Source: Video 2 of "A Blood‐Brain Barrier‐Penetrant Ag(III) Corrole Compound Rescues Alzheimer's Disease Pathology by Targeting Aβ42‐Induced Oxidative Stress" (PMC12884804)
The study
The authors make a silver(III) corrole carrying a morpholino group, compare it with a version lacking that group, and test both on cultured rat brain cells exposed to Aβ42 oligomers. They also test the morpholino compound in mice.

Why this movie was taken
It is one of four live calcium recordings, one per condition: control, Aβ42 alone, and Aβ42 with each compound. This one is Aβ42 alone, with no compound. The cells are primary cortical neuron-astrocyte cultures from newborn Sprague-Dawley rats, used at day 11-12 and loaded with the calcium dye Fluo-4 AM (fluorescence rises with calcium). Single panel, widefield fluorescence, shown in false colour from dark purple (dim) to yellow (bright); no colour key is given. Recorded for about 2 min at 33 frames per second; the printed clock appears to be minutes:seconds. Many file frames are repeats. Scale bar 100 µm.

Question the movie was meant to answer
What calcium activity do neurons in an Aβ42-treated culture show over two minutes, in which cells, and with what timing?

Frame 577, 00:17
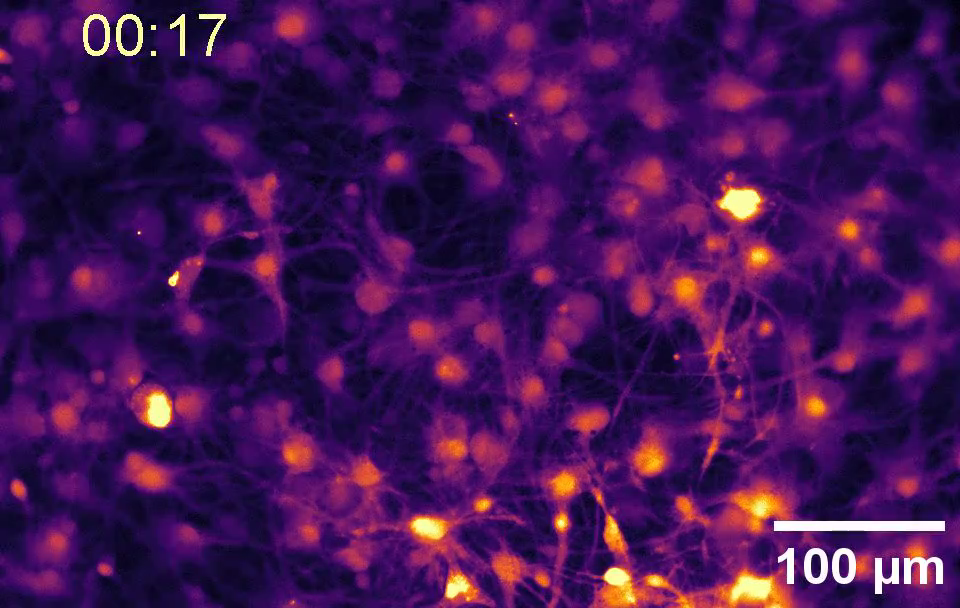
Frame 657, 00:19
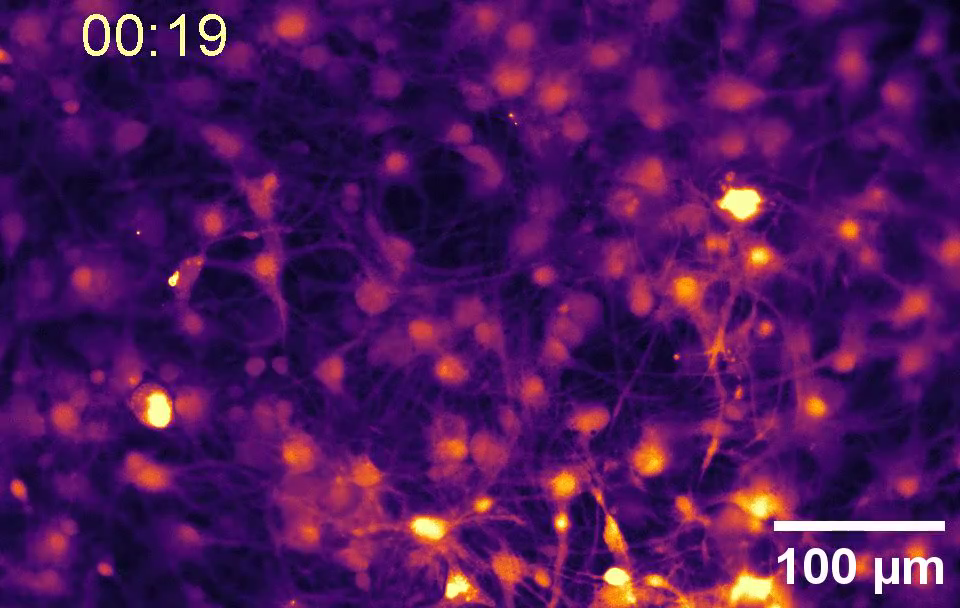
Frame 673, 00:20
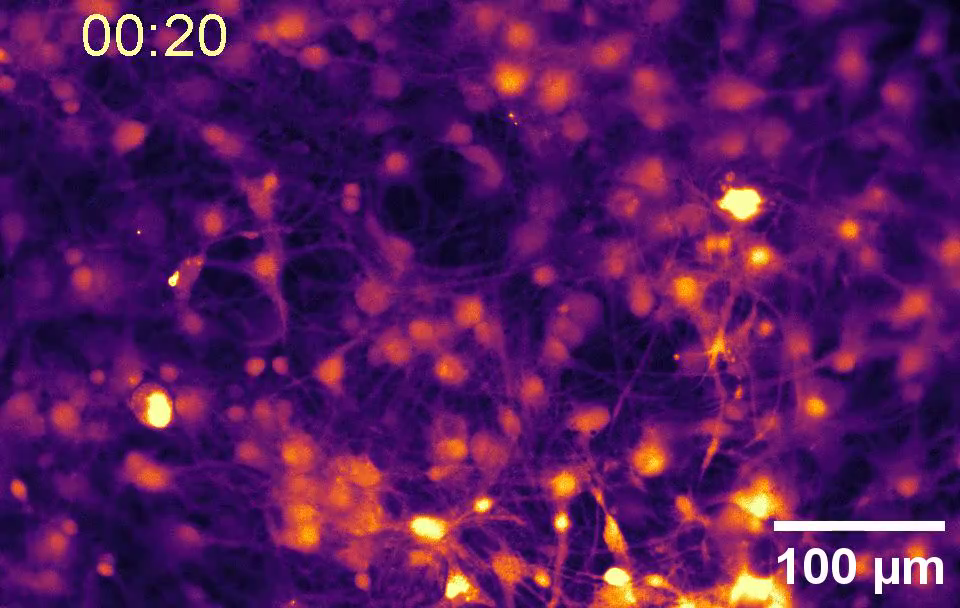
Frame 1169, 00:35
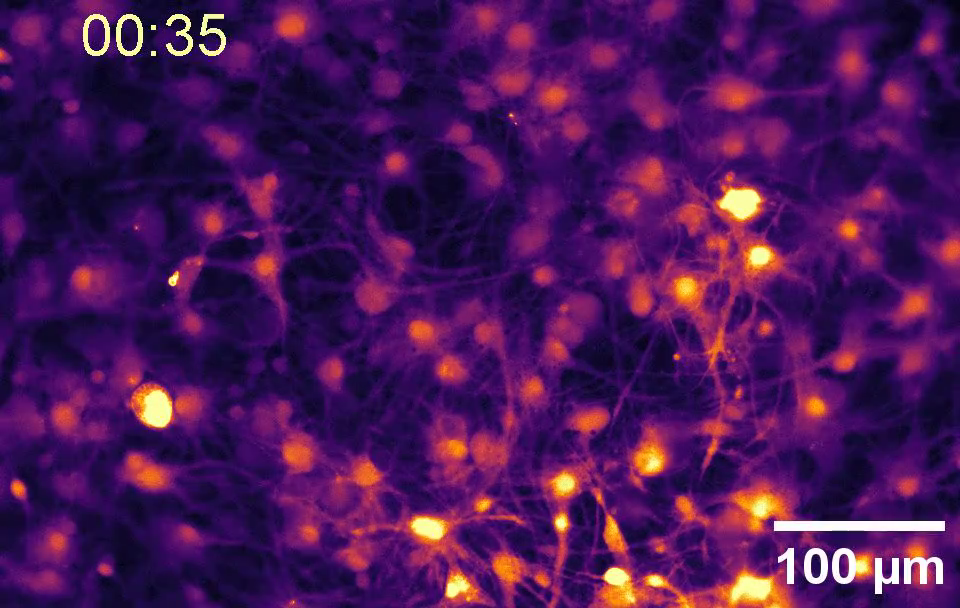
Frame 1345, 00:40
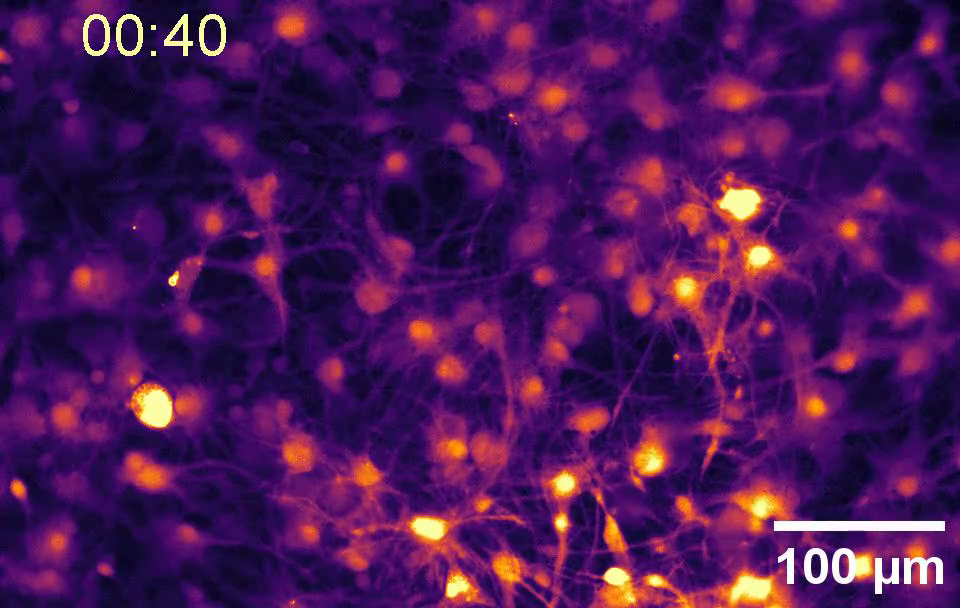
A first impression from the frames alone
Slow transients seem to pass from cell to neighbouring cell as a relay in the right-hand cluster. Seen: a star-shaped cell with radiating processes below the brightest irregular cell is conspicuous at about 13-27 s and then dims. The soma just below the irregular cell is strongest at about 33-52 s and then fades. The next soma toward the middle of the field is strongest at about 50-67 s. A further soma on that same side brightens at about 67-85 s. The notes describe these as separate staggered rises and do not report an order. Inference: successive peaks in neighbours tens of micrometres apart give a step rate of only a few micrometres per second or less, slower than typical astrocyte waves and far slower than the bursts. Regenerative cell-to-cell signalling (ATP, gap junctions) with a long wait in each cell could do this, but so could independent transients that happen to line up.

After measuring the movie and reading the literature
Slow calcium rise sweeps across Aβ42-treated brain culture
In one recording of an Aβ42-treated culture, 105 slowly brightening cells light up roughly in order from lower right to upper left at about 6 µm per second, so the right-hand "relay" is part of a field-wide sweep whose speed fits published Aβ-triggered astrocyte calcium waves, though uneven lamp light has not been ruled out.

What cannot be tested comes first: there is no cell marker, no blocker, no illumination record and one field per condition. Cause and mechanism are therefore inferred.

The first reader saw slow brightenings pass between neighbours in the right-hand cluster. For three of four cells named, the order is real: unsaturated rings half-rise at 27, 43 and 60 s. Their centres clip, so visual peak times are unreliable. The fourth, the star-shaped cell, follows the eight field-wide bursts instead.

The same order runs far beyond the cluster. Of 208 spots, 105 brighten slowly without following bursts. Their half-rise times advance from lower right to upper left, R2 0.51, p<0.001, 6.2 µm/s (5.2-8.1; other thresholds and subsets 5.5-10.5), also without saturated cells, without the cluster, and in the left part alone. Local medians are tighter: 32 tiles, R2 0.87. Preburst difference maps show rises moving left while right-hand cells dim. Individual cells scatter: 50 of 105 lie within 10 s of the front, 20 miss it by more than 20 s. Beyond the gradient, neighbours are not significantly alike (p=0.10 field; p=0.11 cluster), so no soma-to-soma relay is needed, although a weak one is not excluded.

Several measurements go against a biological front. Starting background alone explains R2 0.30 of timing, and initially brighter cells rise earlier; yet position holds after both (rho 0.50). Bursters' baselines shift weakly the same way (rho 0.36, p=0.022). Fine texture drops in the upper left and somas narrow slightly during the rise. Against focus drift, burst amplitudes change together in all zones. Background-subtracted, none of the other three movies shows a field-wide sweep, with 98% power at their smallest cell counts; but Video 3 without subtraction leans along the same axis (p=0.006).

Best explanation, about 55%: a slow intercellular calcium wave, probably astrocytic, spread by a diffusible signal. Uneven light dose is the main rival, about 20%.

The paper counts peaks in hand-picked neurons and neither plots nor mentions a sweep. The kind is known: Aβ-induced delayed waves in purified rat astrocytes, with 4.5-8 µm/s cited (PMC3706728). So the reader's 'slower than typical astrocyte waves' holds only against faster, mechanically triggered waves (PMC5640625). New is one case in a mixed, bursting Aβ42 culture. A GFAP label, P2Y or gap-junction block, a dimmer lamp and a wider field would decide.

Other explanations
1. Light dose: cells rise once accumulated excitation passes a threshold under uneven light (about 20%). For: 1/starting background alone gives R2 0.30, with initial brightness 0.31; initially brighter cells rise earlier even after position (rho -0.31, p=0.0015); Video 3 raw leans the same way. Against: position still predicts timing after both (rho 0.50, p=5e-8); adding both to the plane only moves R2 from 0.51 to 0.54; the sweep is missing in two movies. Starting background is a poor stand-in for lamp intensity, so this is the main open rival.
2. Strict cell-to-cell relay in the right cluster (about 8%). For: 3 somas in sequence. Against: no significant neighbour similarity beyond the gradient (p=0.10 field, 0.11 cluster); star cell is a burster.
3. Focus tilt or axial drift (about 6%). For: upper-left texture falls 0.130 to 0.117; soma profiles narrow during the rise in 80% of cells (ring/centre 0.63 to 0.59; also expected if a soma brightens over fixed haze); bursters' baselines shift weakly. Against: lateral drift 0.1 px; bursters' burst amplitude falls in all zones together; summed 12 µm light rises with the soma; right-hand cells return while neighbouring texture is unchanged.
4. Independent transients that happen to line up (about 3%). Against: p<0.001 for cells and tiles.
5. Flow, temperature or other bath gradient (about 8%). No data either way.
Saturation and burst contamination rejected by a check.

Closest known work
Nearest opened: PMC3706728 (passages), a model paper from the group of Chow et al. 2010. It states that Aβ1-40 induces delayed, long-range intercellular calcium waves in purified rat cortical astrocytes, with 4.5-8 µm/s cited for glutamate- and Aβ-induced waves (printed 'μM/s'), and cites spontaneous waves in APP/PS1 mice. Same: rat cortex, Aβ, no mechanical trigger, slow front, speed. Differs: purified astrocytes, Aβ1-40. 
Chow et al. 2010 itself (PMC2810812): not in the open collection, not read. 
PMC5640625 (passages): mechanically evoked astrocyte waves, 22.6 µm/s near, 9.3 µm/s in the distal stage attributed to ATP diffusion, distal radius about 200 µm; no Aβ. 
PMC6946540 (abstract in search only): blue light alters gene expression in rat cortical cultures; background for the light rival.
Left as new: the front in a mixed culture with Aβ42 while other cells burst in synchrony, and its extent, about 490 µm along the axis.

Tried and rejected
Spline plus burst-template separation: spline absorbed part of the bursts and clock digits were counted, replaced by non-burster selection with the clock masked. First decode gave no output. Plane versus radial versus diffusion-like fits: indistinguishable. Light map from other movies' backgrounds: rho -0.24, p=0.02, inconclusive because those backgrounds contain cells. Onset relative to bursts: 68 of 105 onsets fall 4-12 s after a burst, no clear locking but not tested against chance. The first burster focus check selected cells with small baseline change and so was biased; repeated without that limit it gave a weak sweep in bursters too.

